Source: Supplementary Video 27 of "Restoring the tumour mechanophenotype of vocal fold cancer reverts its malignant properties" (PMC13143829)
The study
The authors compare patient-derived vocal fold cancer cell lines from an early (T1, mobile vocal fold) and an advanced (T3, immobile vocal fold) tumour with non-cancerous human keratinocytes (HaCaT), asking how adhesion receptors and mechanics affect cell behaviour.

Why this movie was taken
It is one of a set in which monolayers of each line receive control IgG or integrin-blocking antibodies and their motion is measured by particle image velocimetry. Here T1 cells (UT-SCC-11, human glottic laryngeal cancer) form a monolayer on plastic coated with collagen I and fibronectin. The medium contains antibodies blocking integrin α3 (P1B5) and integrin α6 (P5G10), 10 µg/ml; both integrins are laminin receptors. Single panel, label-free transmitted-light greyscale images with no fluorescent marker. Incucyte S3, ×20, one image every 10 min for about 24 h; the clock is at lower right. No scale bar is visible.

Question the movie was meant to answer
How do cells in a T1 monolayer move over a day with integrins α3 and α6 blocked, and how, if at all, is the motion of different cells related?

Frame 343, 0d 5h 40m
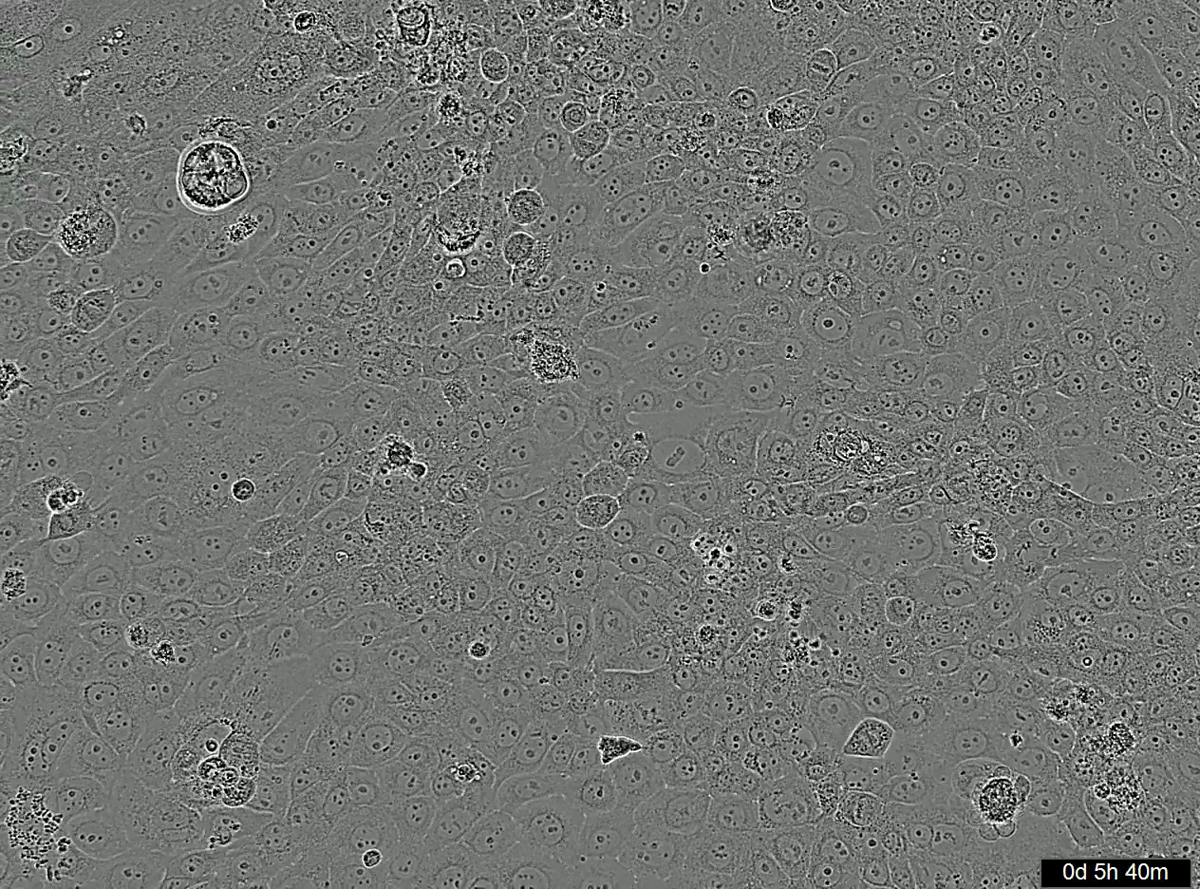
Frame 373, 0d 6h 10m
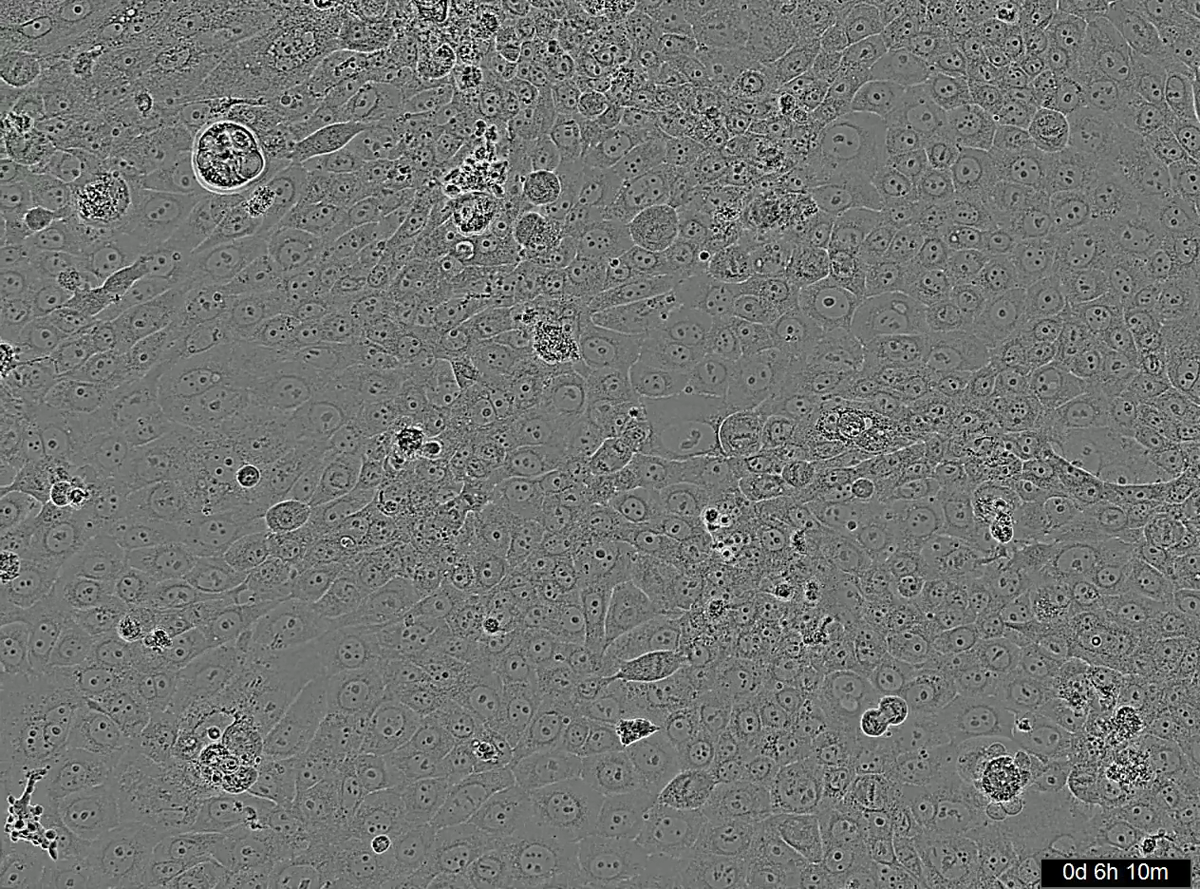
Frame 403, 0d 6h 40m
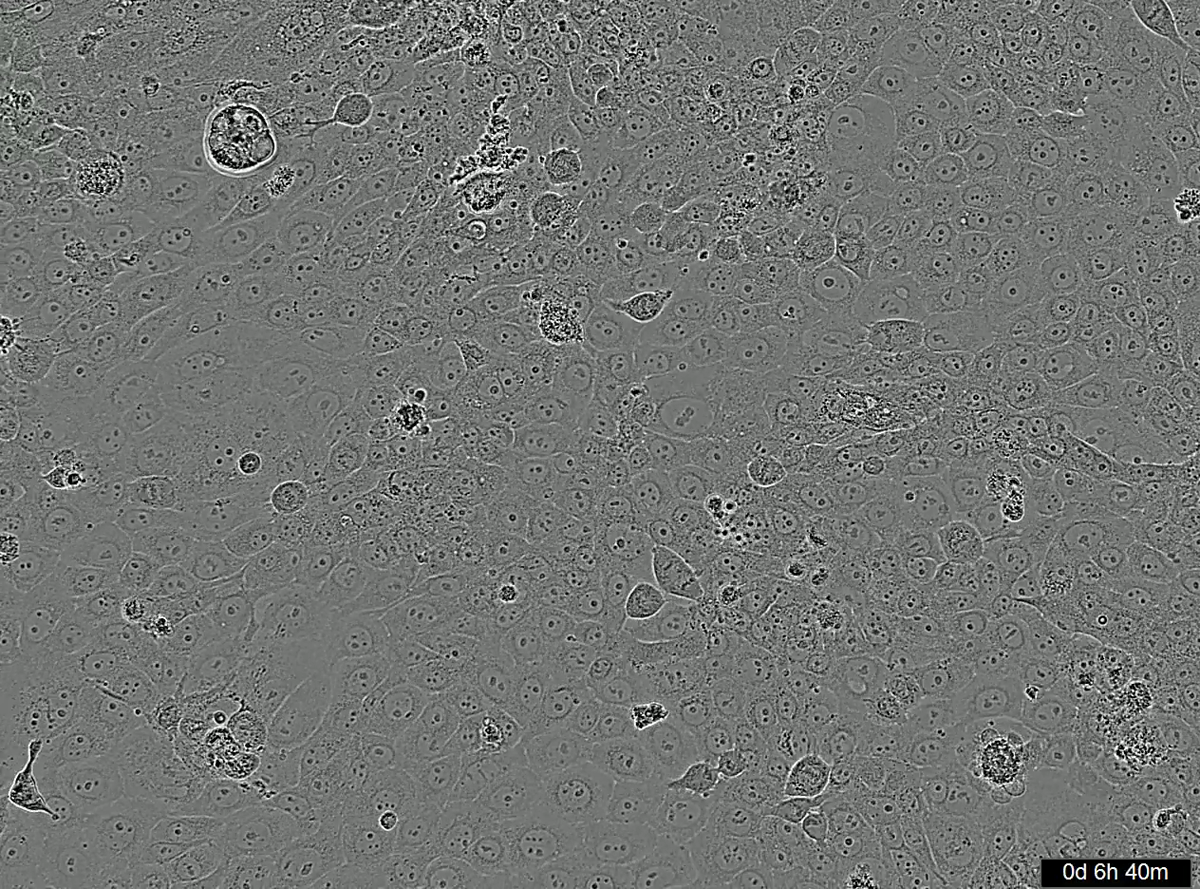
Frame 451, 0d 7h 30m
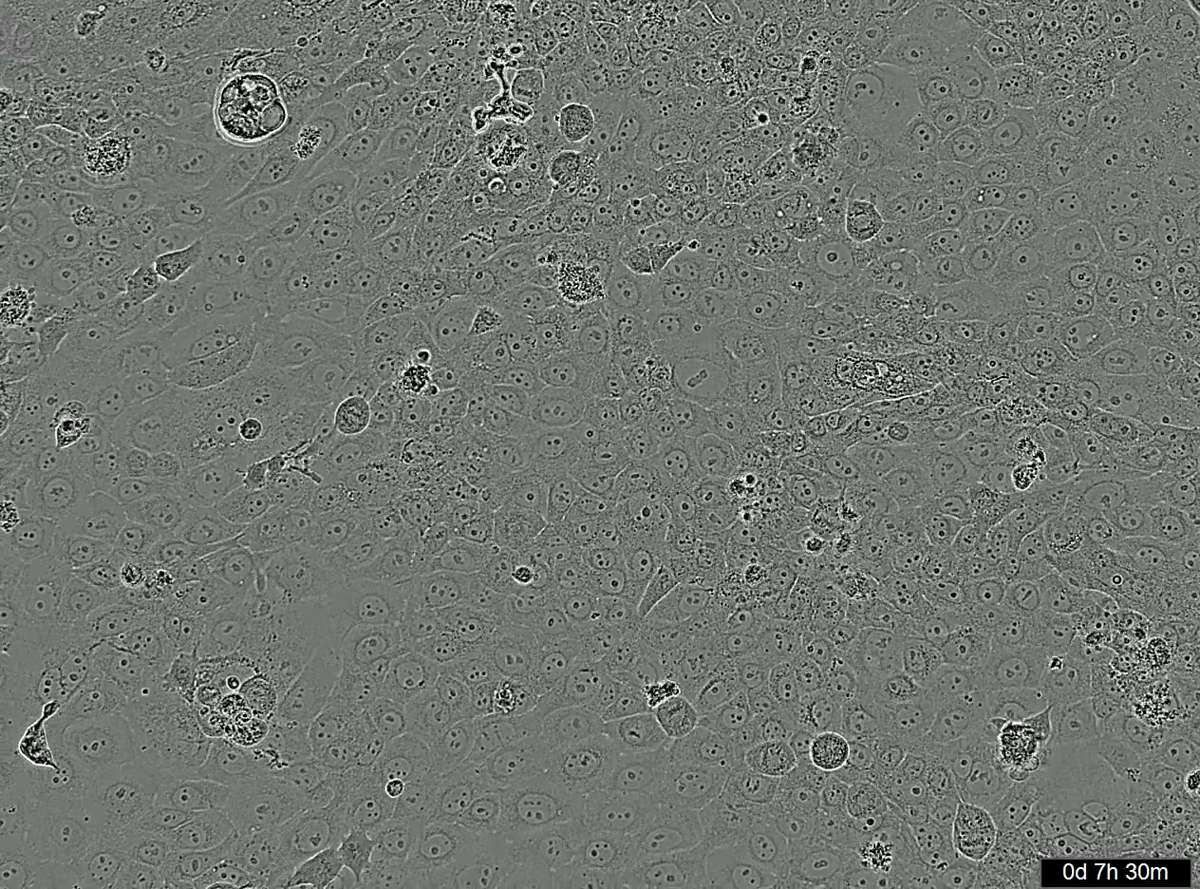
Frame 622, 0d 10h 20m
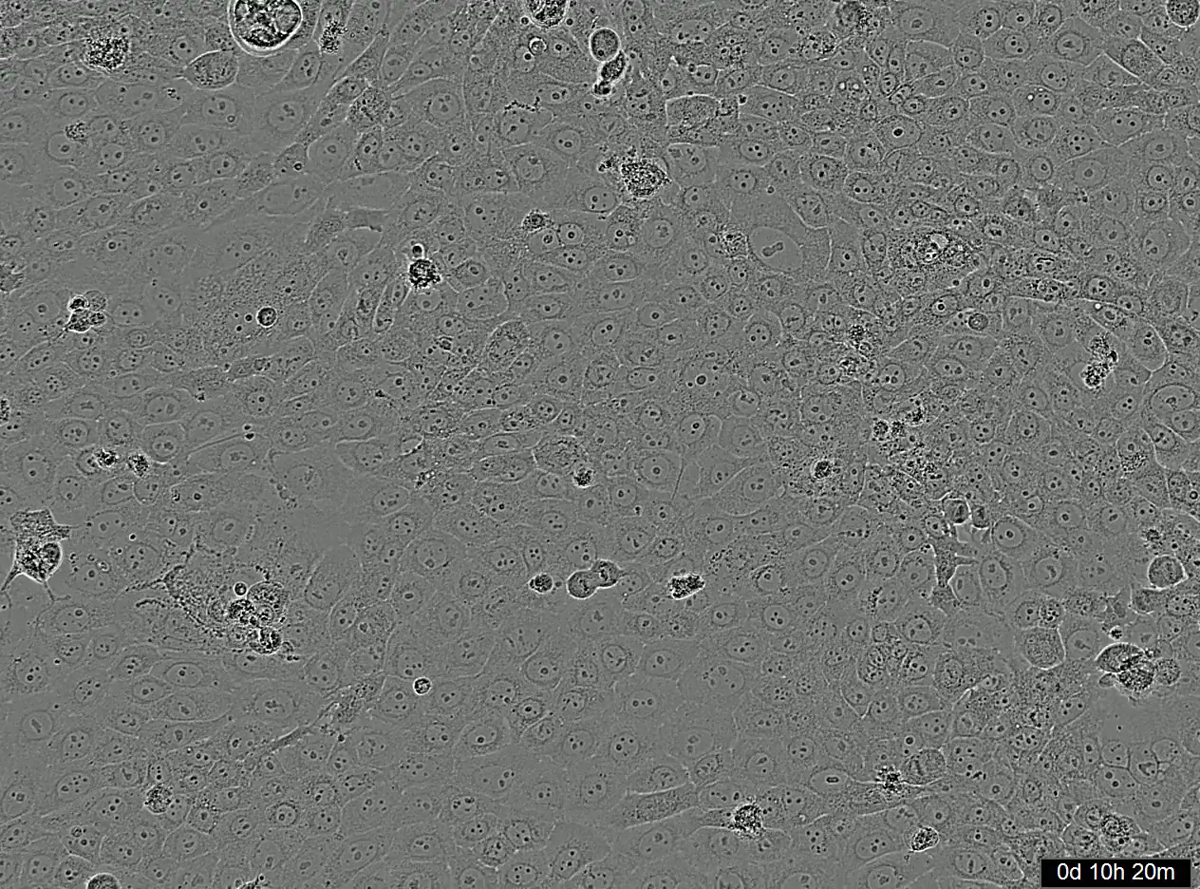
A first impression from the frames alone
Many cells lie with their long axes oblique or transverse to the direction they travel. In the close-ups many spread cells and spindles on the left are elongated obliquely around 5–8 h. Many are nearly crosswise later (about 14–21 h), while the sheet moves mainly upward. Motile cells in streams often align along the flow. Crosswise elongation suggests that cells are stretched sideways or compressed along the stream, which would suit the left-to-right fan described earlier. Cell shape would then report tissue stress and not individual migration polarity. This is a visual impression and was not measured.

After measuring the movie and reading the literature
Flowing tumour cells tend to lie crosswise
In five films of early vocal fold cancer cell sheets that travel together, cells lie across their path more often than along it, and their shape matches the stretch the sheet has undergone over the previous hours, with or without integrin-blocking antibodies; the cause is not tested.

What has not been tested comes first: nobody perturbed strain or flow here, no forces were measured, each condition is one field, and T3 was not examined. The cause therefore remains inference.

What is seen is a moderate bias. In the main T1 movie 41% of 4147 nucleus detections lie more than 60° from the local flow and 24% within 30°, where chance gives 33% each. On the left it grows from 5-8 h to 14-21 h (48% against 17%), as the first reader thought, then fades after 21 h. On the right it is gone at 14-21 h. The detector passed rotation and stretch checks, and line features agree in 11 of 11 frames.

It does not need α3α6 blockade. All five T1 movies opened share the sign in nuclei, IgG most strongly, α3 weakly; borders agree less regularly in α3 and β1. The one NC movie lacks it but hardly flows.

The best account is that the sheet fans out sideways and cells keep the stretch for hours. Tracing nuclei back, their axes match the past 4 h of strain better than the next 4 h in 5 of 5 T1 movies, and another movie's strain predicts little. Where strong accumulated stretch runs along the flow, cells lie along the flow in 4 of 5; α6, with 39 nuclei, does not.

Several results cut the other way. With instantaneous strain the switch does not appear. In the mid-field at 5-8 h cells stay crosswise although current stretch runs along the flow; on the left the match to current stretch falls while the crosswise bias rises. β1 is crosswise without net crosswise stretch, and a transverse term survives the strain fit in 4 of 5 T1 movies. Past strain may explain the first three; an intrinsic wide-cell polarity could explain them too. I put strain history as main cause at about 65%.

The reader's claim that shape reports tissue stress is untested. Sideways stretching is seen; compression along the stream is not. MDCK work shows that stress and shape can be misaligned.

The paper's Fig. 3 and Extended Data Fig. 4 plot speed, correlation length and velocity alignment, not cell axes. The nearest paper opened found shape and velocity largely independent in polar HaCaT sheets; simulations already link flow shear to cell alignment. What is new is the transverse bias in these T1 movies and its match to strain history: a new case of a known kind. Replicate wells, border segmentation, traction imaging and imposed flow geometry would decide.

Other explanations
(1) Intrinsic crescent-like polarity, cells wider than long across their own motion: about 35% as a real contributor, about 20% as main cause. For: points a-f. Against: 4 of 5 T1 movies switch to along-flow where accumulated stretch runs along flow; no flow term in α3.
(2) Shape drives flow (active nematic), about 10%: future strain correlates less than past strain in 5 of 5, but is not zero in main (+0.07 to +0.11).
(3) Fixed optical or scaling bias, <3%: axis turns with flow (main +10° for flow 71°; IgG +40° for 119°; α6 -83° for -172°).
(4) Aperture error in PIV (motion across lines is easier to detect), about 5%: NC gives +0.036 with the same pipeline, but at low speed, so it is not fully excluded.
(5) Stage drift as flow, <3%: non-uniform field, different directions in different wells, mean about 0 in NC.
(6) α3α6 blockade as cause, <5%: IgG is as strong.
(7) Debris or spindles only, about 3%: bright debris masked; fitted objects are mostly ordinary nuclei, though some false fits are visible.

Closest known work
Nearest opened: PMC11023523 (passages): confluent HaCaT sheets with long-range polar flow; shape tensor against velocity found 'largely independent'. Left as new here: a transverse bias in 5 of 5 T1 carcinoma movies and its match to backtracked strain. The methods differ (OrientationJ there, nuclear ellipses here), so the contrast is not a clean line difference.
PMC11459176 (opened, passages): simulations where shear-aligning flows order cell deformation; same mechanism class, but simulation and no transverse flock.
PMC11059169 (opened, passages): MDCK stress often misaligned with shape; warns against reading stress from shape.
PMC6050267 (abstract only): single fish keratocytes with stress fibres almost perpendicular to migration; precedent for rival 1.
PMC6131553 (abstract only): coordinated HaCaT sheets.
PMC7613005 (abstract only): uniaxial stretch orders cells in Xenopus epithelium.

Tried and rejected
Gradient structure tensor: failed the synthetic-stretch check, dropped. Integrin-specific effect: rejected using IgG. Ranking antibodies by effect size: rejected, one field each. Instantaneous strain as full explanation: rejected by a check. Aspect ratio over time: not used, templates are discrete. µm conversion: not used, no scale bar; with a nominal unverified 0.73 µm/px my speeds would be well below the paper's plotted values, unresolved. NC is a weak negative: little flow, 4 h strain ratio 1.06 against 1.17-1.25 in T1, and the detector was inspected by eye only on the main T1 movie.

